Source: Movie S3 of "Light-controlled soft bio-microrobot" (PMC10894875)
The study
The authors use living cells of the single-celled, flagellated, photosensitive alga Euglena gracilis (about 50 µm long and 9 µm wide) as microrobots, which they call "Ebots". They shine blue light from an LED (centre wavelength 450 nm) on the cells and study their swimming and body shape.

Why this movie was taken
It belongs to the motion-control tests at high light intensity (3000 lx), in which the light is switched on for different lengths of time, from 400 to 2400 ms in the matching figure. The LED lights the whole field of view. These are microscope images with no fluorescent marker described for this movie. The first and last frames each show one cell, with a printed heading giving a turning angle (60° first, 360° last), a red box giving the light state ("Light off" in both) and yellow dotted arrows and arcs added by the authors. Scale bar 50 µm in the first frame, 20 µm in the last. No clock is printed; frame interval and playback speed are not stated.

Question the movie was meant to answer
How does a cell's swimming and heading compare before, during and after high-intensity light of different durations?

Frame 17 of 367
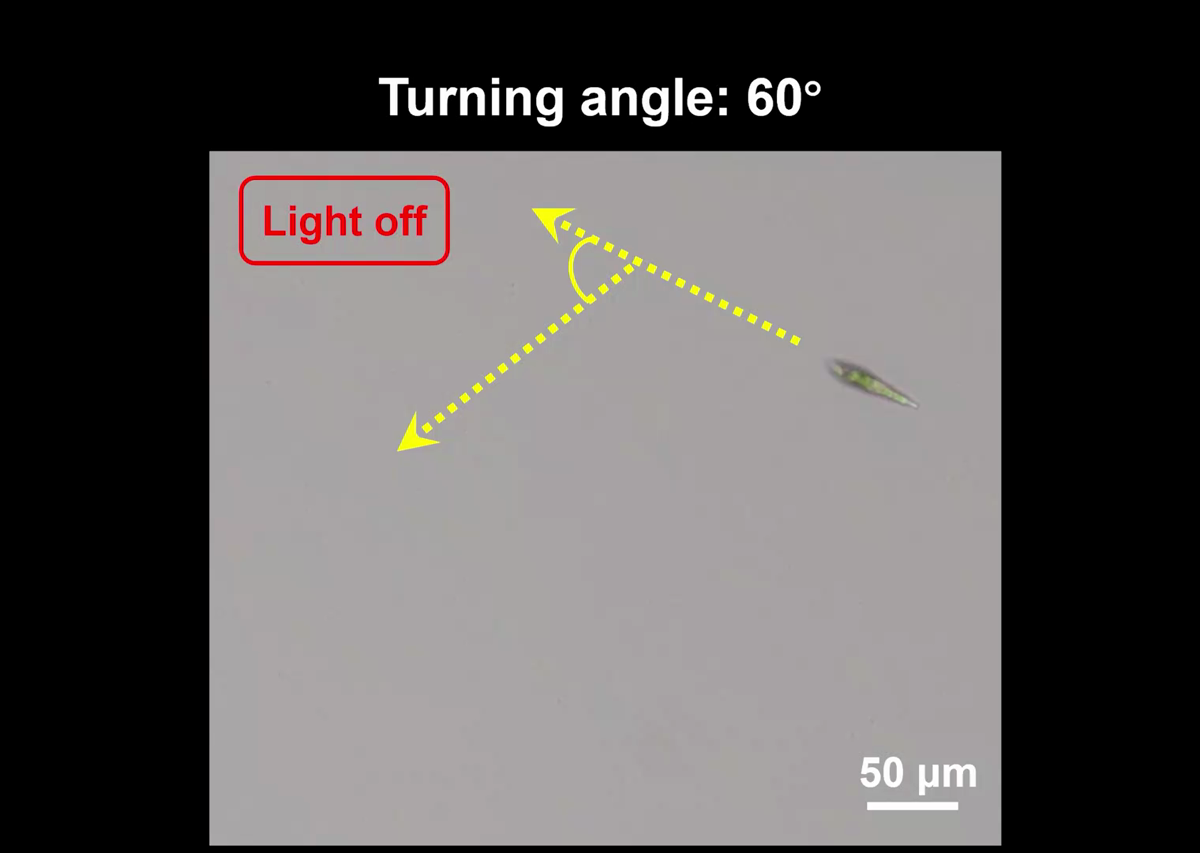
This Euglena cell is in its cruising form before any blue-light stimulus: a slender spindle about 55 µm long, with its blunter end facing along the first drawn arrow and its pointed tail trailing. The drawn path is the authors' annotation, and one frame cannot show speed, but the extended shape and alignment fit forward swimming. Chloroplasts fill much of the body and give it its pigmented, granular look.

In Euglena generally, a single emergent flagellum, too fine to resolve here, beats at the front and pulls the cell forward while it rolls about its long axis. Sliding strips of the pellicle, driven from beneath the membrane, let the body bend or round up. Near the flagellar base, the paraflagellar body holds photoactivated adenylyl cyclase, a flavin protein that makes cAMP in blue light. Other work ties this enzyme to the step-up photophobic response, in which a sudden brightening changes the flagellar beat and swings the cell off course.

Because the LED lights the whole field, the cell has no bright-dark boundary to steer by. The experiment therefore asks whether pulse duration sets how long the cell keeps turning, and so its new heading, here labelled as a 60° change.

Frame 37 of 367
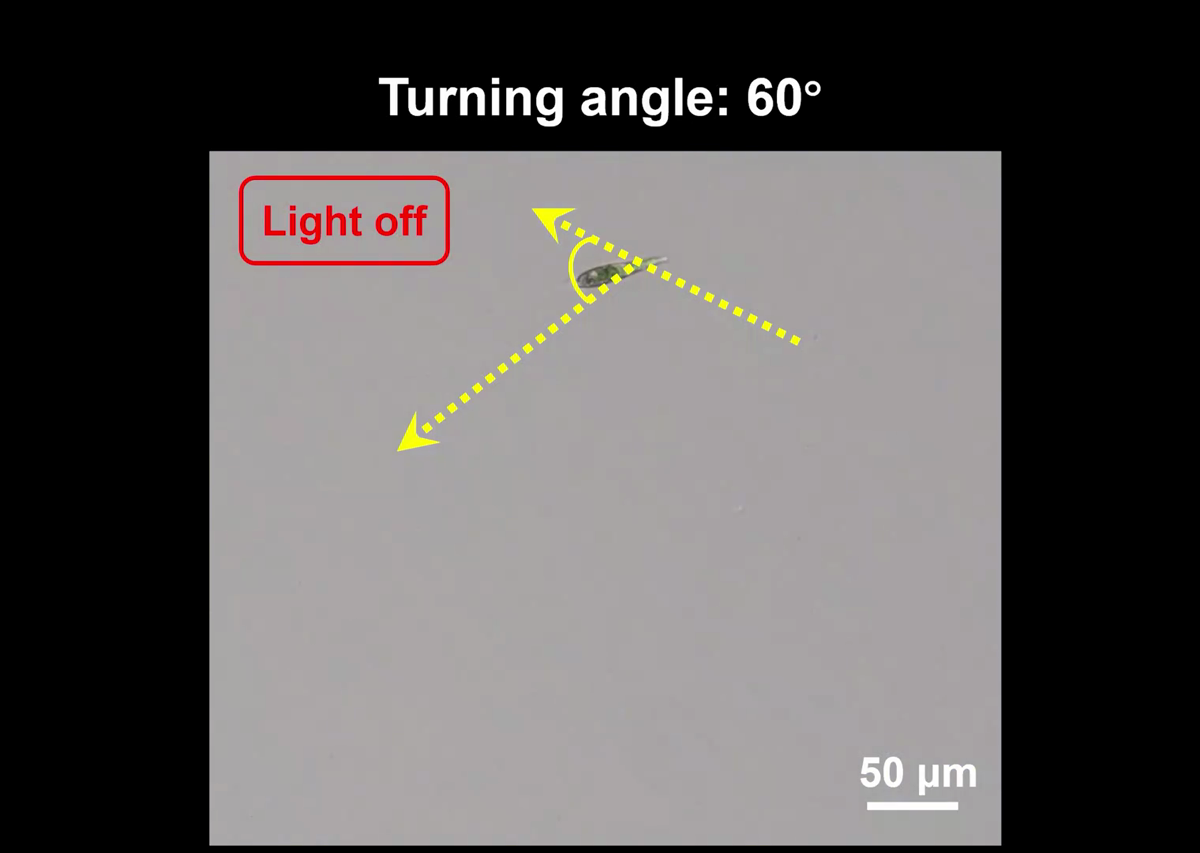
The blue pulse has knocked the cell out of straight cruising. Before the light it holds its course, covering roughly 115 µm blunt end first, which now confirms forward swimming. For most of the short pulse its axis stays close to the original heading. In the last lit frame the front has already swung by about 20°, and in the first dark view by about 40°, toward the second arrow, so most of the labelled 60° turn is complete. Displacement also falls during the swing, from about 8 to 6 µm per frame, as if thrust were being diverted into rotation.

The cell stays about 50 µm long, with a plump front and a thin, clear tail. It has not rounded up, so this looks mainly like flagellar steering rather than a pellicle-driven contraction. Probably cAMP made by the photoactivated cyclase altered the beat, pushing the front sideways. Because the swing begins while the light is still on, switching off cannot have triggered it, though it could shape the rest. One turn cannot exclude chance, but the timing strongly suggests a response to light.

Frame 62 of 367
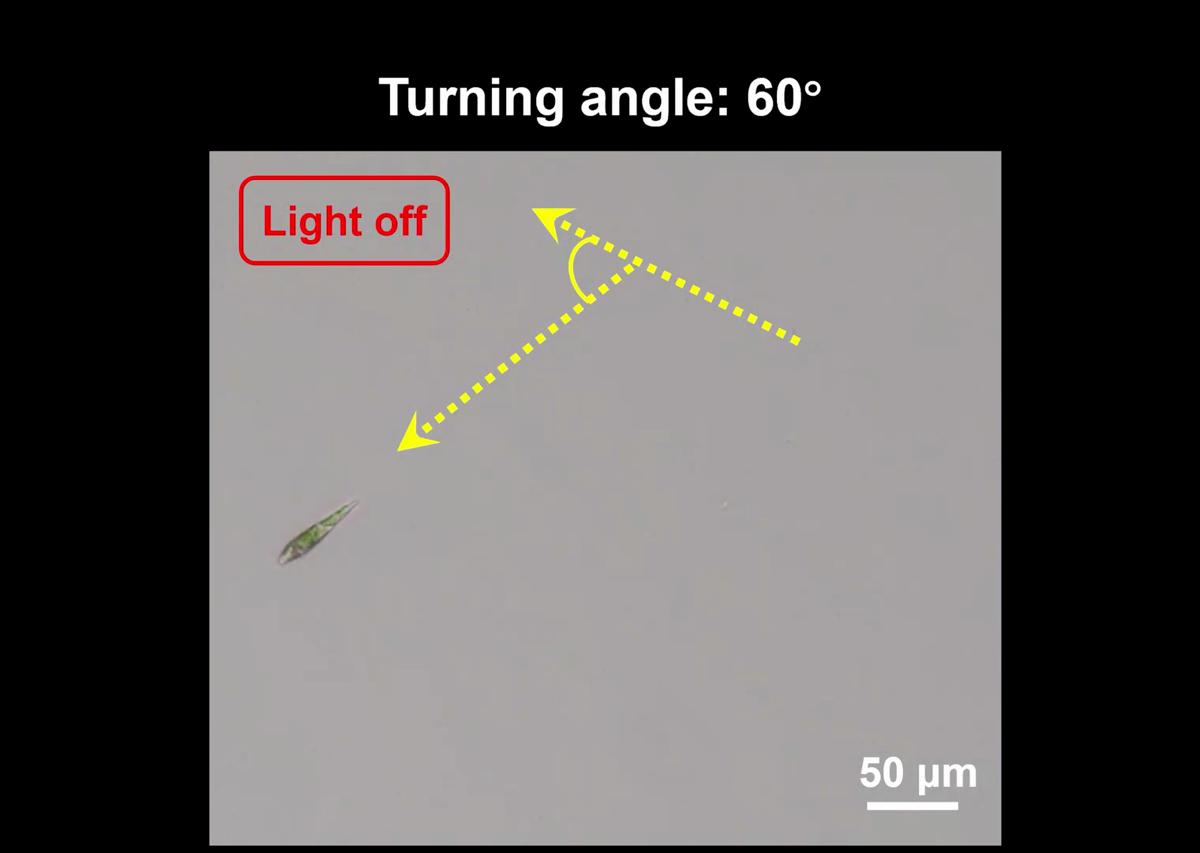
With the blue light off, the cell finishes its turn and returns to straight cruising. Its axis swings through the last 25-30° within a few frames, and it then holds a course about 65° from the original, close to the labelled 60°. It covers about 220 µm blunt end first at a nearly even pace, so thrust has recovered from the slowdown during the swing.

The turn slightly outlasts the light, then stops without reversing. This fits a short-lived internal signal: probably the cyclase shuts off, leftover cAMP is broken down, and the flagellum resumes its forward beat. Under even lighting, nothing steers the cell back, so the new heading stays.

The body remains a long spindle, supporting flagellar steering over pellicle contraction. Its axis rocks by roughly 10° either side of the path while its chloroplast pattern shifts, as expected of a cell rolling along a helix, though the roll itself is not resolved.

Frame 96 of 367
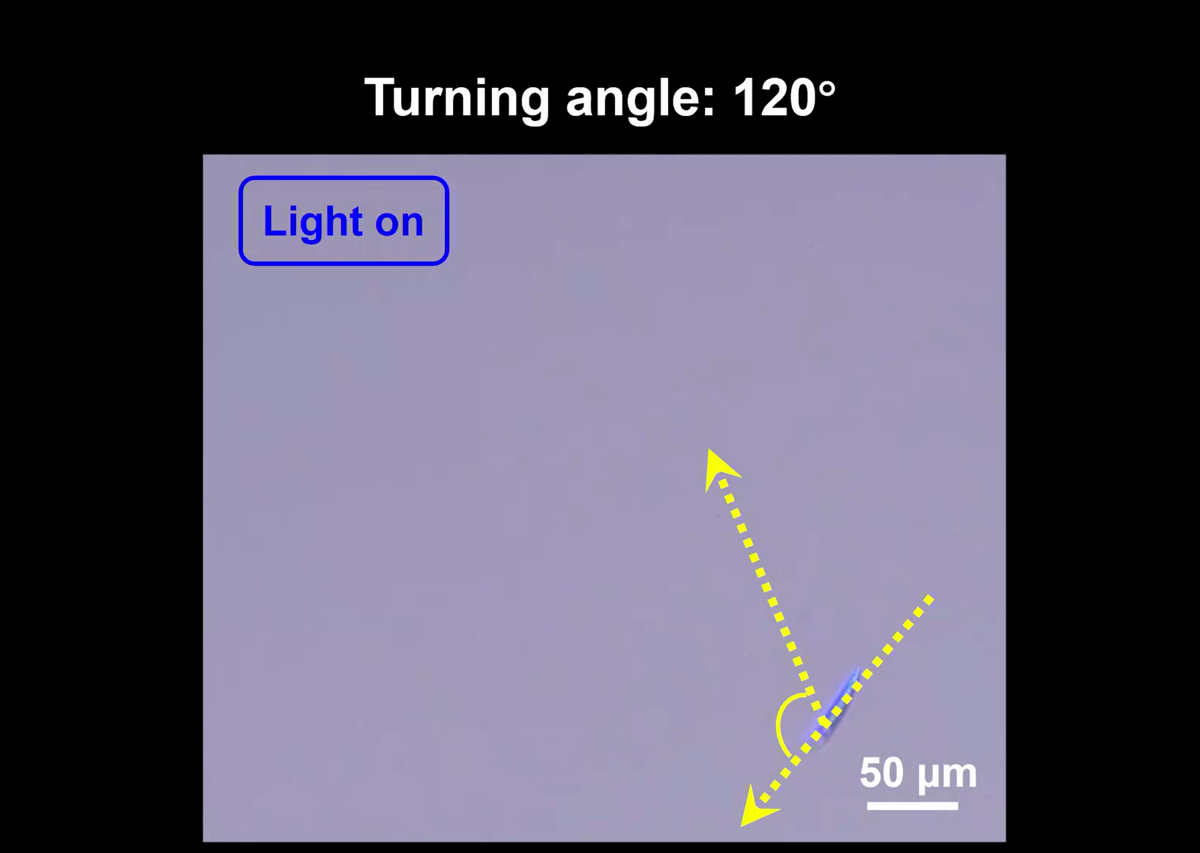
A new trial begins, possibly with another cell, and the blue light has just reached its photosensor without visibly changing its course. In the dark this Euglena lies along the first drawn arrow; after an initial near-standstill that may be an editing pause, it moves about 40 µm along that line. With the light on, it is still an extended spindle about 50 µm long, within roughly 10° of its incoming course, no more than the rocking seen earlier. The 120° turn has not started; its arrow marks a later path.

As in the 60° trial, the heading does not swing at once. Photoactivated cyclase probably begins making cAMP immediately, but the signal must build and alter the flagellar beat before the heading shifts. A larger turn could come from a longer pulse keeping the cyclase active, though pulse length is not shown. The cell's brightness is probably scattered LED light, not a physiological signal.

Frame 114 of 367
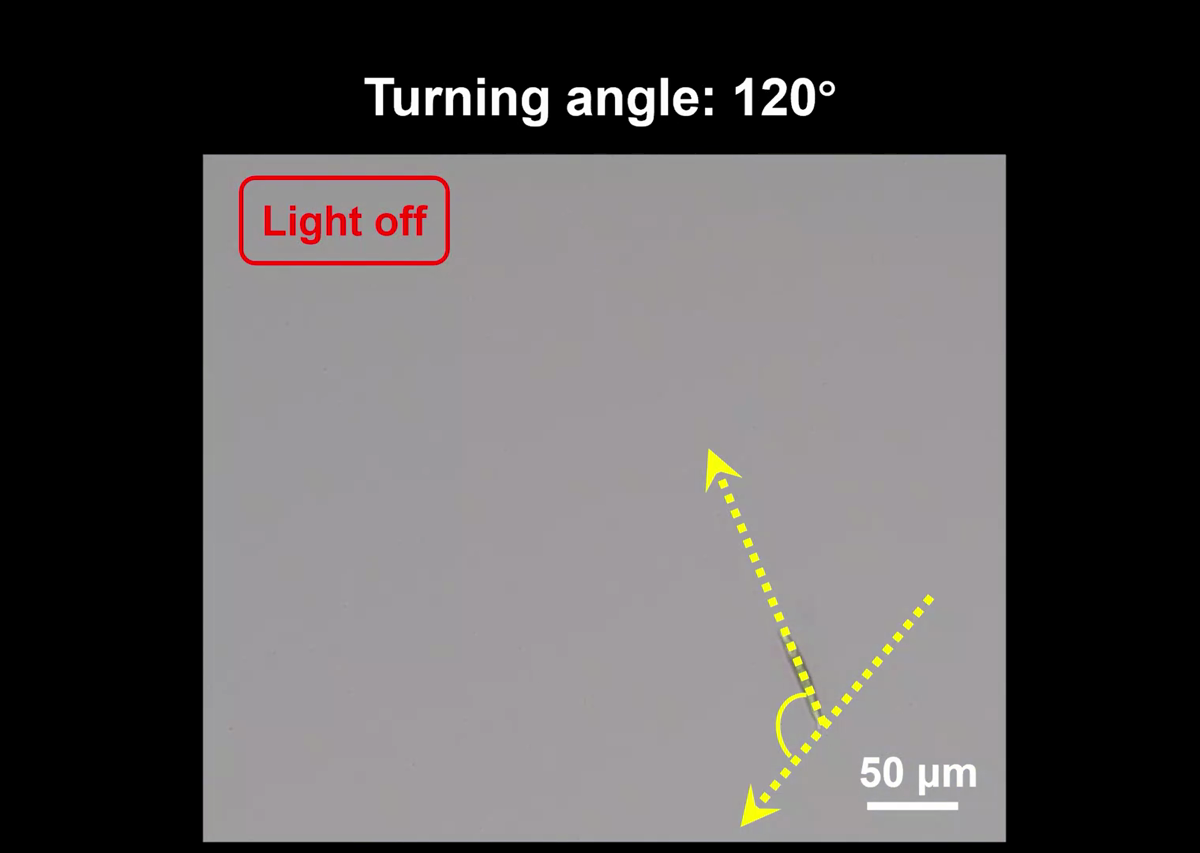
The blue light has driven a large, continuous reorientation that carries the cell to its labelled 120° heading. After a lag of about four lit frames it swings its front one way, reaching about 75° from its incoming course in the last lit frame. It is near 90° in the first dark view and about 110° one frame later, and then settles at about 115-120°. Its centre drifts only about 25 µm, so it pivots nearly on the spot, and full cruising has not visibly resumed.

The body remains a stiff spindle about 50-55 µm long, so flagellar steering again explains the turn better than pellicle bending. Probably the active cyclase keeps cAMP raised, holding the flagellum in a sideways-pushing beat, and the turn fades once the signal decays. More than half the turn precedes light-off, so switching off cannot have started it, but the last 40° or so comes in the dark and could have been shaped by it. The larger angle fits a longer pulse, but different cells or roll phases could contribute.

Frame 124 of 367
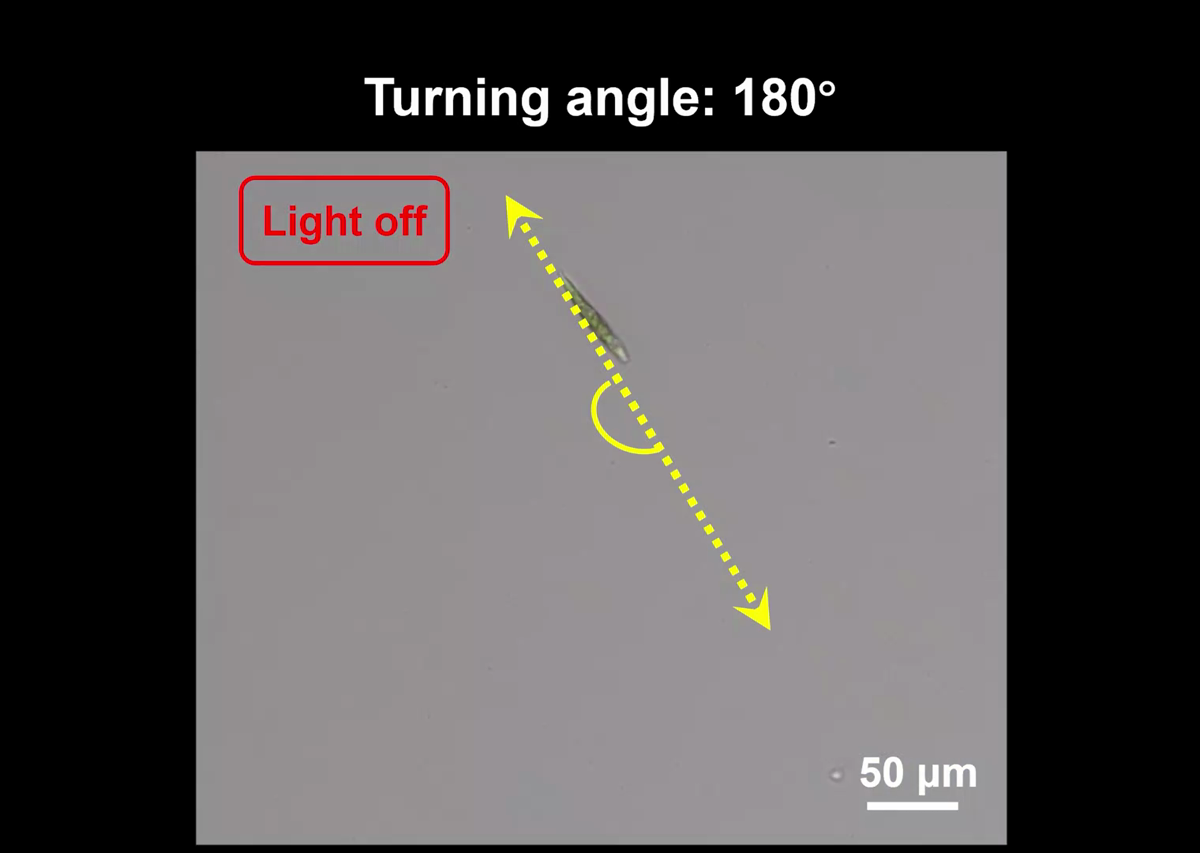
Having finished its 120° turn, the cell regains forward movement in the dark and keeps its new heading. It advances roughly 25-30 µm along the outgoing arrow, still an extended spindle, with only slight rocking of its axis. This updates the previous note: forward motion does return, and at about 3 µm per frame it matches this cell's own pace before the light. Thrust has therefore recovered within this clip, probably because the flagellum left its sideways-pushing beat as cAMP fell. The 60° cell covers more ground per frame, but it also did so before its light, so that contrast more likely reflects a different cell or playback speed. The clip ends before a long straight run.

The next trial, labelled 180°, opens with a cell, possibly another individual, about 60 µm long and packed with chloroplasts. Its blunter end points into the drawn path and its thin end away, so by the polarity seen earlier it is probably about to swim along it. This one dark view shows neither motion nor a reversal.

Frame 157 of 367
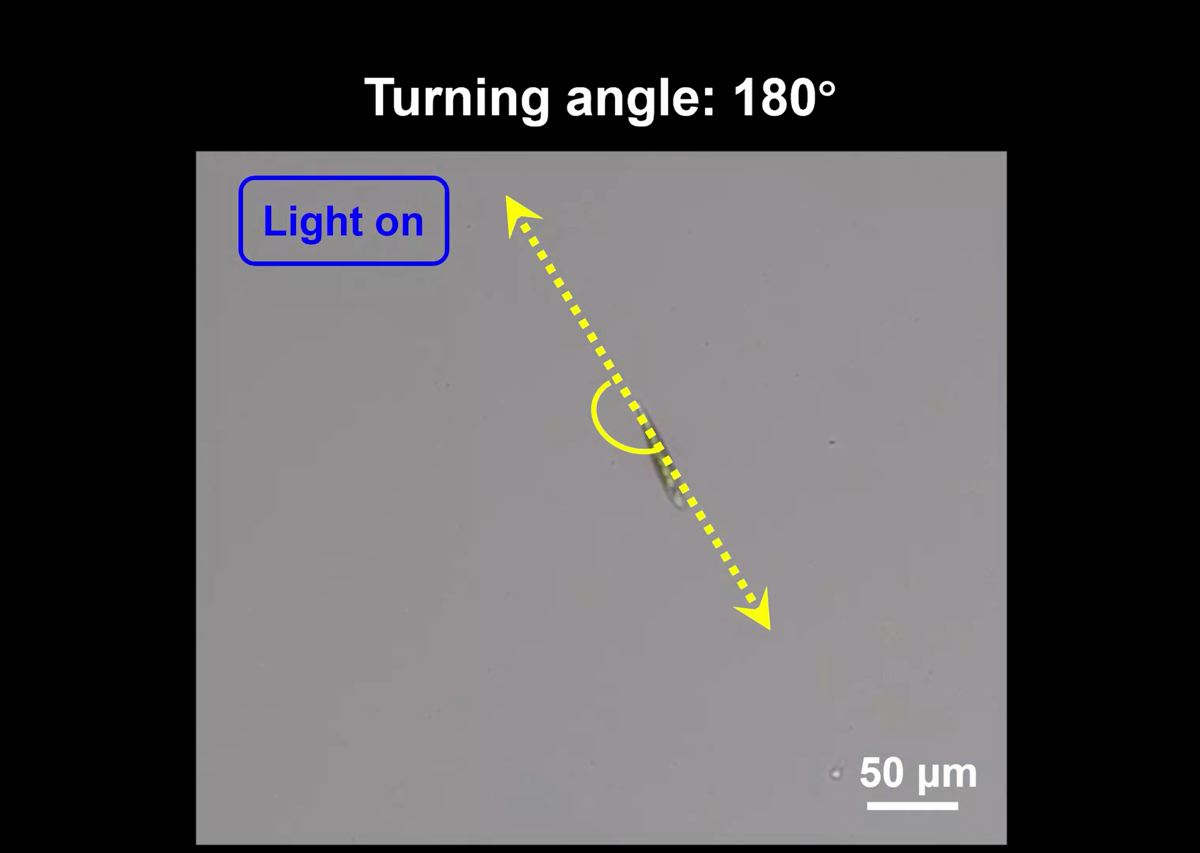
The cell cruises straight through the dark period and has not turned. It leads with its blunter end, confirming the polarity suggested in the last note. After an initial standstill, which is probably an editing hold, it covers about 85 µm, or about 5 µm per frame, so flagellar thrust is strong. Its axis rocks within about 10° of the path and its chloroplast pattern shifts, fitting a rolling, helical swim.

The label has just changed to "on", but the field is not yet visibly lit, so blue light has probably not reached the photoactivated cyclase. The straight course is therefore still dark behaviour and shows no response lag.

The labelled 180° change could come from the body pivoting, as before, or from swimming backward without rotating. Which end leads on the return will tell them apart.

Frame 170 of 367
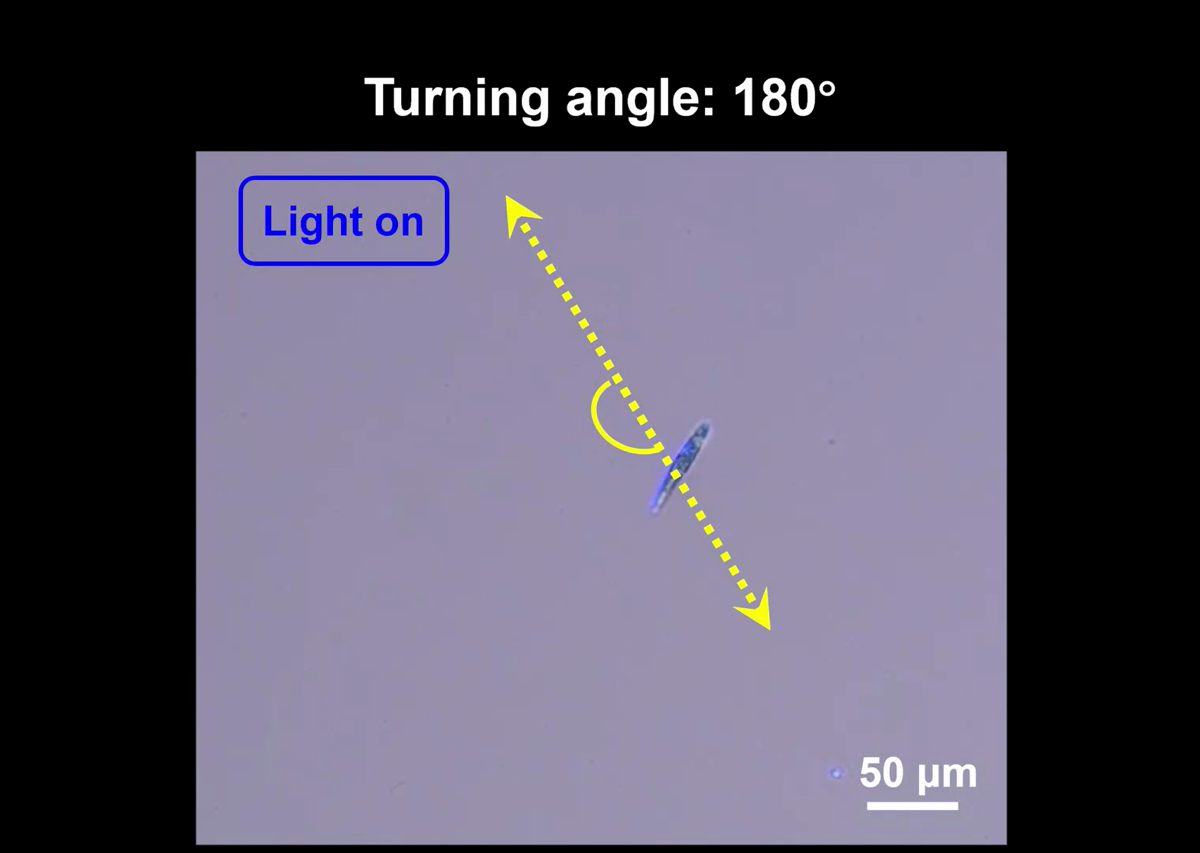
The Euglena cell is reversing by pivoting its body, not by swimming backward. Once blue light reaches it, it holds its old course for about four or five frames, travelling some 15-20 µm. Its blunter front then swings one way through roughly 120°, leaving about 60° to go. The swing runs at about 10-20° per frame, and the cell's centre drifts only about 15 µm.

All of this turning happens while the light is still on, so here light-off cannot be the trigger. The sustained swing suggests that the flagellum has switched into a sideways-pushing beat, probably held there by cAMP from the photoactivated cyclase. The short lag fits the time needed for that signal to build and act on the beat. Such a one-way swing probably also means the cell's usual rolling is reduced, since rolling would keep changing the turn direction. The body stays a spindle about 60 µm long, so pellicle contraction is not driving it.

